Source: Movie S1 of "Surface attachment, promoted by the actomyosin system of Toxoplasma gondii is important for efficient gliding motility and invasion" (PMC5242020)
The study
The authors compare Toxoplasma tachyzoites lacking actin (act1), myosin light chain 1 (mlc1) or myosin A (myoA) with control parasites, to test what the actomyosin system does in gliding motility, surface attachment and host cell invasion.

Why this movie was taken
It is a control recording for the 2D motility assay, for comparison with the mutants. It shows an RH-strain parasite expressing KillerRed, a red fluorescent protein, with the actomyosin genes intact. Freshly egressed parasites were placed on a glass-bottom dish coated with foetal bovine serum; no drug treatment is mentioned. Single panel, greyscale, A594 (red) channel only, widefield DeltaVision Core microscope, 20x objective. One frame per second, 115 frames; the printed clock (min:s) runs from 00:00 to 01:54. A scale bar is drawn without a printed length; it is 10 µm in the matching figure, so probably the same here. A tachyzoite is about 7 µm long. The paper does not say what other bright objects in the field are.

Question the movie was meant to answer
Does a control parasite move on the coated surface, and if so, along what path, how fast and how continuously?

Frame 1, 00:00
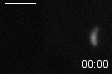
A Toxoplasma tachyzoite has neither cilia nor crawling protrusions. It glides with a motor held in the narrow space between its plasma membrane and the inner membrane complex. In the standard model, myosin A, with its light chain MLC1 anchoring it to the inner membrane complex, pushes short actin filaments rearward. The filaments are coupled to secreted adhesins such as MIC2 that grip the substrate, so the cell slides forward, apical end first. Subpellicular microtubules keep the body stiff and curved with a slight twist, which on flat surfaces typically gives circular or helical gliding, or upright twirling. This control has the actomyosin genes intact, so its path, speed and continuity on the serum coat set the baseline for the act1, mlc1 and myoA mutants.

At time zero the KillerRed-filled parasite is a single crescent lying along the glass, about 6.5 µm long if the bar is 10 µm, so it has the normal tachyzoite form and is not standing on one pole. One end is narrower and dimmer; this could be the tapered apical end or an end tilted out of focus, so I can't yet assign polarity. KillerRed shows the cell body, not actin, myosin or adhesion sites, and one frame can't tell whether the parasite is attached or already gliding.

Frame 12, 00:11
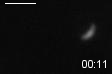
The parasite is reorienting on the serum coat rather than gliding away: it swings and rolls about its own long axis. Over the first 6 to 7 s the body turns through roughly 45° to 50°, clockwise as seen. The broad end sweeps nearly 5 µm (if the bar is 10 µm), while the narrow, dimmer end moves only 1 to 2 µm, as if grip there were firmer. The body centre shifts nearly 3 µm by 00:05, more sideways than lengthwise, then slips back about 1 µm, leaving a net 2 µm.

The crescent straightens, and by 00:11 its hollow side faces the opposite way. A stiff, curved cell would look like this if it rolled about half a turn, probably showing its curve edge-on midway. In helical gliding, such a roll comes with forward travel of about a body length, which is missing here. Motor force through uneven adhesions could produce the swing and roll, but a loosely tethered cell drifting passively remains possible. Polarity stays unassigned until one end clearly leads.

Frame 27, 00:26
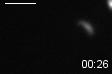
The parasite pauses, then begins to glide abruptly. Until about 00:18 it holds nearly still, its centre shifting by about 1 µm. At 00:20 it slips about 1 µm backward, and for 1 to 2 s its outline is broad, straight and dimmer while its total KillerRed signal hardly changes. It is therefore briefly out of focus, either because it lifted or rocked or because focus slipped; the hollow side is on the same flank afterwards.

It stays put until 00:22. Then, within 1 s, it lunges about 2 µm along its own axis and turns about 45° counterclockwise as seen, before settling to 0.6 to 1 µm/s. By 00:26 it has covered about 4.5 µm (if the bar is 10 µm) and turned roughly 100°. The centre's path follows the body's long axis, and the hollow side faces into the turn, as in the counterclockwise circular gliding known for tachyzoites (PMC3906025). Passive drift wouldn't be expected to keep that alignment, so myosin A pulling on actin linked to surface adhesins is now the likelier cause. The leading end, which looks more tapered, is therefore probably apical. A still phase ending in a lunge could mean that force built against held contacts until they gave way, or that adhesions had to re-form first; neither motor nor adhesins are labelled.

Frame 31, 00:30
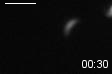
The parasite is now in sustained circular gliding. In 4 s its centre travels about 6 µm, nearly a body length, and it turns roughly another 95° counterclockwise. Mean speed has risen to about 1.5 µm/s (if the bar is 10 µm). It is fastest in the first second, near 2 µm/s, then eases to just above 1 µm/s without stopping.

The same tapered end leads throughout and the body follows along its own length, which strengthens its assignment as apical. The hollow flank stays on the inside of an arc about 7 µm across, with no sign of a roll. Elsewhere, tachyzoites lying on their side also glide counterclockwise at such speeds, and the microtubule-stiffened curve probably steers them.

Turning slows along with travel, as expected if path curvature is set largely by body shape and speed by how well motor force reaches the substrate. The slowing could therefore reflect stronger rear adhesion or weaker motor-adhesin coupling, neither of which KillerRed can show.

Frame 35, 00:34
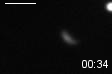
The parasite keeps gliding in a circle at a steadier pace, without stopping. Its centre travels about 4 µm in 4 s, close to 1 µm/s throughout (if the bar is 10 µm), so the earlier slowing has levelled off and not become a stall. Adhesion and release are therefore probably near balance. In other work, new adhesins are secreted apically and old ones are cleaved, largely by the protease ROM4, letting the cell slide off its rear contacts.

The same end leads and the hollow flank stays inward through another 85 to 90° counterclockwise, bringing the turn since 00:21 to roughly three quarters of a circle. A single motor pulse with passive coasting cannot explain this, because viscous drag would stop a cell this small almost instantly.

Contrary to my last note, turning has not slowed in proportion to speed: the arc is now about 5.5 µm across, though this difference is near measurement error. Uneven grip along the body may help the curved shape set the path.

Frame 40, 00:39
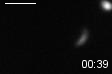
The parasite glides on without a pause, and by dead reckoning its turning since 00:21 now adds up to about one full circle in some 18 s. Its centre travels about 5.5 µm in these 5 s (if the bar is 10 µm), at about 1.3 µm/s in the first second and then a very steady 1 µm/s. The tapered end leads and the hollow flank stays inside another 95° or so of counterclockwise turn.

The arc measures about 6.5 µm across, between my last two estimates, so the apparent tightening was probably measurement error. This again favours the stiff, curved body as the main guide, with less need for uneven grip.

Such continuity implies that the motor's track is renewed as the cell advances. In other work the formin FRM1 assembles actin at the apical tip, and the filaments are carried rearward along the body, which probably happens here unseen. Motion this smooth and aligned with the body does not look like drift.

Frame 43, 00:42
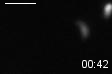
The parasite carries its circular glide into a second lap without pausing. Its centre advances about 3 µm in 3 s, or 0.9 to 1.1 µm/s (if the bar is 10 µm), while the body turns about another 55° counterclockwise. The tapered, dimmer end still leads and the hollow flank stays inside. The implied circle is about 6 µm across, matching the first lap within error, so steering seems to be built into the curved cytoskeleton, whereas speed varies more. The leading end looks fainter and softer, so the apical tip may ride slightly above the glass while grip lies further back, though shallow focus on a thin tip would look the same.

The bright neighbour at the field edge changes outline nearly every second without travelling away. It may be a second parasite, perhaps upright and twirling or rocking, but its identity is unknown and one frame per second cannot resolve a spin. The glider's smooth path beside it argues against fluid flow moving both.

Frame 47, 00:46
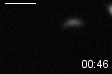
The parasite keeps gliding without a pause, so its motor, adhesin supply and rear release are probably all still keeping pace. Its centre advances about 4.2 µm in 4 s (if the bar is 10 µm), at 0.9 to 1 µm/s for 3 s and then about 1.4 µm/s in the last second. It turns another 70 to 75° counterclockwise, about 1.4 laps since 00:21. The circle is still 6 to 7 µm across, with the same end leading and the hollow flank inside. In other work, calcium signalling through CDPK1 drives the microneme secretion that supplies adhesins, and probably remains active here. KillerRed can generate damaging oxygen species when lit, and its signal has fallen by about a quarter since the start, probably by bleaching, so the cell is receiving an appreciable light dose; gliding nevertheless shows no sign of decline.

The neighbour is brightest when compact and round, then dimmer when elongated, before largely leaving the field. An upright cell tipping over would do this by shortening the fluorescent column along the viewing axis, which favours rocking or twirling, though its identity remains unknown.

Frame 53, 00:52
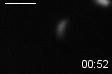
The parasite slows without stopping, then recovers, so its forward drive fluctuates within a continuous glide. Its centre advances at about 1 µm/s until 00:48, drops to roughly 0.5 µm/s until 00:51, then returns to near 1 µm/s (if the bar is 10 µm). It covers about 4.5 µm and turns another 70° or so counterclockwise, reaching about one and a half laps since 00:21.

Turning slows and recovers with travel, and the circle stays near 7 µm across with the same tapered end leading. This supports a path set by the stiff, curved body and a speed set by traction. A brief delay in releasing rear adhesions, or fewer engaged actin-adhesin links, could cause the dip; recovery argues against lasting KillerRed damage.

The neighbour returns bright and elongated, shifting a few micrometres along the field edge. This weakens my link between elongation and dimming, and it may be swinging or gliding rather than twirling in place.

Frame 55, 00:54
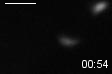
The parasite bursts forward. Its centre covers about 5 µm in 2 s, at roughly 2.5 µm/s in both seconds (if the bar is 10 µm), the fastest stretch so far. It also turns about 100° counterclockwise, with the same end leading and the hollow flank inside, reaching nearly 1.9 laps.

Although speed has more than doubled, the circle stays near 6 µm across, the clearest evidence yet that the curved body sets the path while motor traction sets the pace. In vitro, myosin A moves actin at 4 to 5 µm/s (PMC11631758), so the motor probably has spare speed that adhesion normally holds back. The burst comes straight after the slow stretch that ended at 00:51, much as the first lunge at 00:22 followed a pause. In malaria sporozoites, speed peaks follow drops in traction force, as rear contacts rupture (PMC12884444). The same may happen here, or more actin-adhesin links may have engaged.

The neighbour, now almost fully in view, has a tachyzoite-like size and swings its long axis markedly, so it is probably a second parasite. It shifts less than the glider, so shared drift cannot explain the burst.

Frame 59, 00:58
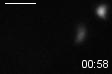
The burst is brief: within a second the parasite drops back to a steady glide of about 1.3 µm/s (if the bar is 10 µm) without stalling. Its centre covers about 5 µm in 4 s while the body turns another 85 to 90° counterclockwise, bringing the total since 00:21 to roughly two laps. The tapered end still leads with the hollow flank inside, on an arc about 6.5 to 7 µm across. Falling back this fast fits a sudden release of held rear contacts better than a lasting rise in motor activity, though a short-lived gain in engaged actin-adhesin links could look the same.

The neighbour is brightest when compact and round at 00:57, after being broader and dimmer at 00:56. That revives the link between elongation and dimming I had weakened at 00:52. Because its centre stays within about 2 µm, it is probably anchored and rocking or twirling; 1-s sampling can't separate these.

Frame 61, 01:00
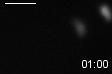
The parasite settles back to its cruising pace after the burst. Its centre advances about 2.2 µm in 2 s, or 1.1 to 1.2 µm/s (if the bar is 10 µm), within its usual range. The extra drive has therefore left no lasting change in speed, which favours a brief release of held contacts over a sustained rise in motor activity or adhesin secretion. The body turns another 40° or so counterclockwise, so the glider is now into its third lap, with the faint tapered end leading and the hollow flank inside. The arc, about 6.5 µm across, matches earlier ones.

The neighbour goes from compact and bright to elongated and dimmer over the same 2 s, as one end extends progressively away from the glider and its centre shifts only about 1.5 µm. This graded change fits an upright cell tipping toward the glass, and so favours rocking over fast twirling, though 1-s sampling could still hide a spin. The glider's outline also softens a little, so slight loss of focus may add to the neighbour's dimming, but not to its lengthening in one direction.

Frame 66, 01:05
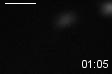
The parasite keeps gliding without a pause: its centre covers about 5.5 µm in 5 s (if the bar is 10 µm), slowing gently from about 1.25 to 1 µm/s. The tapered end still leads and the body turns about 85 to 90° counterclockwise, nearing two and a half laps since 00:21. From 01:03 the turn becomes gentler, and the arc widens from about 6.5 to 9 or 10 µm across. Body axis and path keep the small angle they showed on earlier laps, so the cell isn't skidding. It turns less for each micrometre, perhaps because grip is briefly distributed differently along its length, though its blurred outline makes this tentative.

By 01:05 the glider and its neighbour blur and dim together. That favours a focus shift over either cell lifting off or KillerRed damaging it, and continued gliding argues against detachment. The neighbour had become compact and brightest at 01:03, then rounder at 01:04, consistent with righting itself again. Since focus can change too, my reading of its brightness as tilt is less secure, especially for broad, dim moments such as 00:56.

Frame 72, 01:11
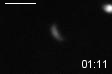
The parasite tightens its turn again and keeps gliding counterclockwise. Within 1 s of the blur it is a sharp crescent again, as is its neighbour, confirming that focus shifted and the glider stayed on the glass. Its centre covers about 6 µm in 6 s (if the bar is 10 µm), near 0.8 µm/s until 01:09, then 1.3 to 1.5 µm/s. The body turns nearly 100°, to about two and three-quarter laps.

The arc narrows from about 9 µm across at 01:06 to 6 µm by 01:10, while body axis and path keep the same small angle as on earlier laps. The wide stretch was therefore real and not an effect of blur, and it shows that body curvature doesn't fix the path completely; where the cell grips the glass probably modifies it.

The neighbour's visible long axis swings roughly 90° clockwise by 01:09, then becomes compact and brightest while the glider stays sharp. Focus therefore cannot explain the brightening, which favours an anchored cell righting itself. Elsewhere upright twirling is also clockwise (PMC3906025), but cropping and 1-s sampling leave this uncertain.

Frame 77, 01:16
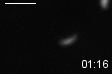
The parasite settles into an even glide and completes roughly its third lap since 00:21, so myosin A-driven traction and rear release are probably back in balance. Its centre covers about 5 µm in 5 s (if the bar is 10 µm), about 1.2 µm/s in the first second and then a very steady 1 µm/s, below the 1.3 to 1.5 µm/s just before. The body turns another 80 to 85° counterclockwise, tapered end first and hollow flank inside. The arc is about 7 µm across, only slightly wider than at 01:11 despite the lower speed, which again suggests that speed has little influence on how sharply the cell turns.

The neighbour becomes round but dimmer at 01:12, then bright and round at 01:13 to 01:14, then elongated and dimmer as it tips outward, partly leaving the field by 01:16. This fits an upright phase ending in another tilt. The dim, round moment, with the glider still sharp, shows that tilt alone doesn't set its brightness; the cell's height above the glass may also vary.

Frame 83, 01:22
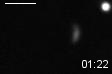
The parasite's forward drive weakens without failing. Its centre covers only about 3.4 µm in 6 s (if the bar is 10 µm), slowing from near 0.8 µm/s to 0.3 to 0.5 µm/s after 01:19. It still turns about 65° counterclockwise, tapered end first and hollow flank inside, on an arc about 6 µm across, so path again holds while speed changes. Slow rear release or fewer engaged actin-adhesin links could cause this, as at 00:48. KillerRed damage can't be excluded until speed recovers. The body also looks slightly broader and dimmer by 01:22, perhaps because it lifts a little or focus drifts.

The neighbour's long axis swings clockwise through roughly 60° by 01:19; the cell then rights itself within 1 s and stays compact and bright to 01:22. This repeats the swing and righting that ended at 01:11. An anchored cell cycling this way is probably motor-driven, since passive rocking should show no preferred direction, though two cropped swings aren't proof.

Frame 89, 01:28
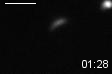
The parasite comes out of its slow stretch, surges and settles back, so its traction recovers within seconds. Its centre makes only about 0.5 µm from 01:22 to 01:23, scarcely faster than the 0.3 µm/s low at 01:21. It then picks up to 1.2 µm/s and nearly 2 µm/s for 2 s, before easing to about 1.1 and 0.6 µm/s (if the bar is 10 µm). This is the third time a slow stretch has led into a surge, after 00:22 and 00:51. The repeat suggests that contacts, perhaps at the rear, hold while force builds and then let go, as described for malaria sporozoites (PMC12884444), though re-engagement of actin-adhesin links would look similar. Recovery argues against lasting KillerRed damage.

The body turns about 120° counterclockwise, tapered end first and hollow flank inside, to about three and a half laps since 00:21. The arc remains 6 to 7 µm across through slowdown and surge, so steering again seems independent of traction.

The neighbour stays compact and bright until 01:24, then grows a dimmer extension that points outward and later toward the glider as its bright centre shifts outward. This fits an anchored cell tipping again, but cropping and 1-s sampling hide which way it swung.

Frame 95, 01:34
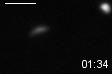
The parasite breaks off circling and makes one cycle of helical gliding, rolling about its long axis as it moves forward. The tapered end still leads, and the cell covers about a body length, 6.5 µm in 6 s (if the bar is 10 µm). It speeds up to about 2 µm/s around 01:31, then slows to roughly 0.5 µm/s.

At 01:29 the crescent looks broader, straighter and dimmer. By 01:30 its hollow side faces the opposite flank, and by 01:31 to 01:32 the leading end has swung about 50° clockwise. The outline shortens slightly at 01:32, and by 01:33 to 01:34 the hollow side is back where it was, with heading nearly restored. The body probably rolls rather than bends.

This matches the helical cycle described elsewhere: tachyzoites glide in a clockwise arc while rolling about 180°, then lift the apical end and flip back onto the left side (PMC3906025). The shortening at 01:32 may be that lift, though this outline can't show roll direction. My steering idea needs amending: curvature sets the turn, but which side lies on the glass sets its direction. Motor force probably follows a slightly spiral track.

The neighbour stays compact and bright, so a focus shift can't explain these changes.

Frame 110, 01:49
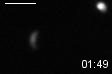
The parasite loses forward drive after its roll, recovers a short circular glide, then nearly stops. From 01:34 to 01:37 it rocks in place: within 2 s the body swings about 30° counterclockwise and then about 45° clockwise, its centre is thrown roughly 1 µm sideways and returns, and by 01:37 it has slipped back about 1.7 µm (if the bar is 10 µm), regaining half of this by 01:39. The neighbour doesn't follow, so the cell itself is pivoting, probably on one firm contact while others let go. Elsewhere, back-and-forth movement has been linked to actin that recirculates instead of flowing steadily rearward (PMC11631758), but nothing here reports actin.

Between 01:39 and 01:44 it travels about 3.2 µm at up to 0.9 µm/s with a hesitation at 01:41, same end first and hollow flank inside, turning about 50° counterclockwise. The roll was therefore a single cycle, followed by circling.

It slows again at 01:45, and to 01:49 moves little more than the slight sideways drift it shares with its neighbour, a longer halt than the slow spell at 01:21. It still lies on its side in crescent form, so detachment looks unlikely. Rear contacts may not be releasing, or fewer actin filaments may be engaged with adhesins; accumulating KillerRed damage or falling calcium signalling also remain possible.

The neighbour stays compact and bright, so its tipping isn't a regular cycle. An upright twirl could continue unseen.

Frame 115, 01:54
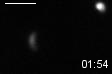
The parasite nearly stalls but still creeps forward, so its traction is weak and not wholly lost. It advances about 0.6 µm in 5 s (if the bar is 10 µm), mostly from 01:50 to 01:52, and turns roughly 10° counterclockwise, tapered end first. That turn fits the same 6 µm circle, so the curved body probably still steers. The neighbour, still compact and bright, shifts about 0.3 µm the same way, so slight stage drift could explain the sideways part of both shifts, but not the glider's turn and advance along its axis.

Unreleased rear adhesions or too few engaged actin-adhesin links could both hold a cell this way. KillerRed damage remains untested: the signal has dropped by about two-fifths since the start, probably by bleaching, but the recording ends before any recovery.

Overall, this control circles for about three and a half laps, mostly near 1 µm/s, with brief surges after slow stretches and one helical roll. Since even an intact motor works intermittently, a short pause in a mutant wouldn't by itself show motor failure.

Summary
In the standard model, a Toxoplasma tachyzoite glides when myosin A, held at the inner membrane complex, drives actin filaments rearward while linked adhesins grip the surface. Neither motor nor adhesins are labelled, so their part here is inferred. The parasite first swings, rolls and pauses (00:00–00:22). It then lunges about 2 µm in 1 s and circles counterclockwise on its side, tapered and probably apical end first, for about three and a half laps by 01:28. Speed is mostly near 1 µm/s, with a burst to about 2.5 µm/s at 00:53–00:54, a low of 0.3 µm/s at 01:21 and a surge to 2 µm/s at 01:25–01:26. Arcs average about 6.5 µm across and turning per micrometre doesn't depend on speed, which suggests that the stiff, curved body largely sets the path and traction the pace; a wider arc around 01:03–01:07 shows that something else, perhaps grip, can modify this. Around 01:29–01:34 the cell apparently rolls while advancing about a body length, one cycle of helical gliding. It then rocks in place and slips back, circles briefly and is barely creeping by 01:54. Distances assume a 10 µm bar.

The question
Yes, this control moves on the coated surface, and the movie answers clearly for this one cell. The path is mainly circular and counterclockwise from 00:22 to 01:28, with one helical cycle at 01:29–01:34. Summed steps give roughly 80 µm from 00:22 to 01:34, averaging about 1.1 µm/s. Movement is sustained but not uniform: a pause before 00:22, slow stretches at 00:49–00:51 and 01:19–01:23, rocking without progress at 01:34–01:39, and very weak motion after 01:45. Exact speed is only partly answered, because the bar length is presumed and 1-s sampling shortens curved steps. One parasite cannot show how often controls glide, and without a mutant the movie doesn't test the need for actin, MLC1 or myosin A.

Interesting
First, the circles migrate. At the same heading one lap later, the cell lies about 1 to 2.5 µm further on, always away from its neighbour. Uneven grip around each lap could do this. Slight stage drift may contribute, since both cells shift that way at about 0.07 µm/s late on, although the neighbour shows no such trend earlier. I am confident of the shift, unsure of the cause; traction-force mapping with fixed reference beads over many laps would test it.

Second, a slow stretch leads into a surge three times: 00:22, 00:51 and 01:21–01:23. This suggests that held adhesions suddenly release, as speed peaks following drops in traction do in malaria sporozoites (PMC12884444). Confidence is moderate for the pattern and low for the cause, because motor re-engagement looks the same. Faster imaging of labelled adhesins, with and without blocked rhomboid cleavage, could separate them.

Third, the neighbour, probably another tachyzoite, alternates between compact-bright and elongated forms near one place, then stays compact after 01:29. It may be anchored by one pole, rocking or twirling. A KillerRed parasite in the companion helical-gliding movie also brightens as its outline shortens, which supports tilting. Confidence is moderate for tilting, low for motor drive. Fast 3D imaging with an apical marker, plus an actin inhibitor, would test this.

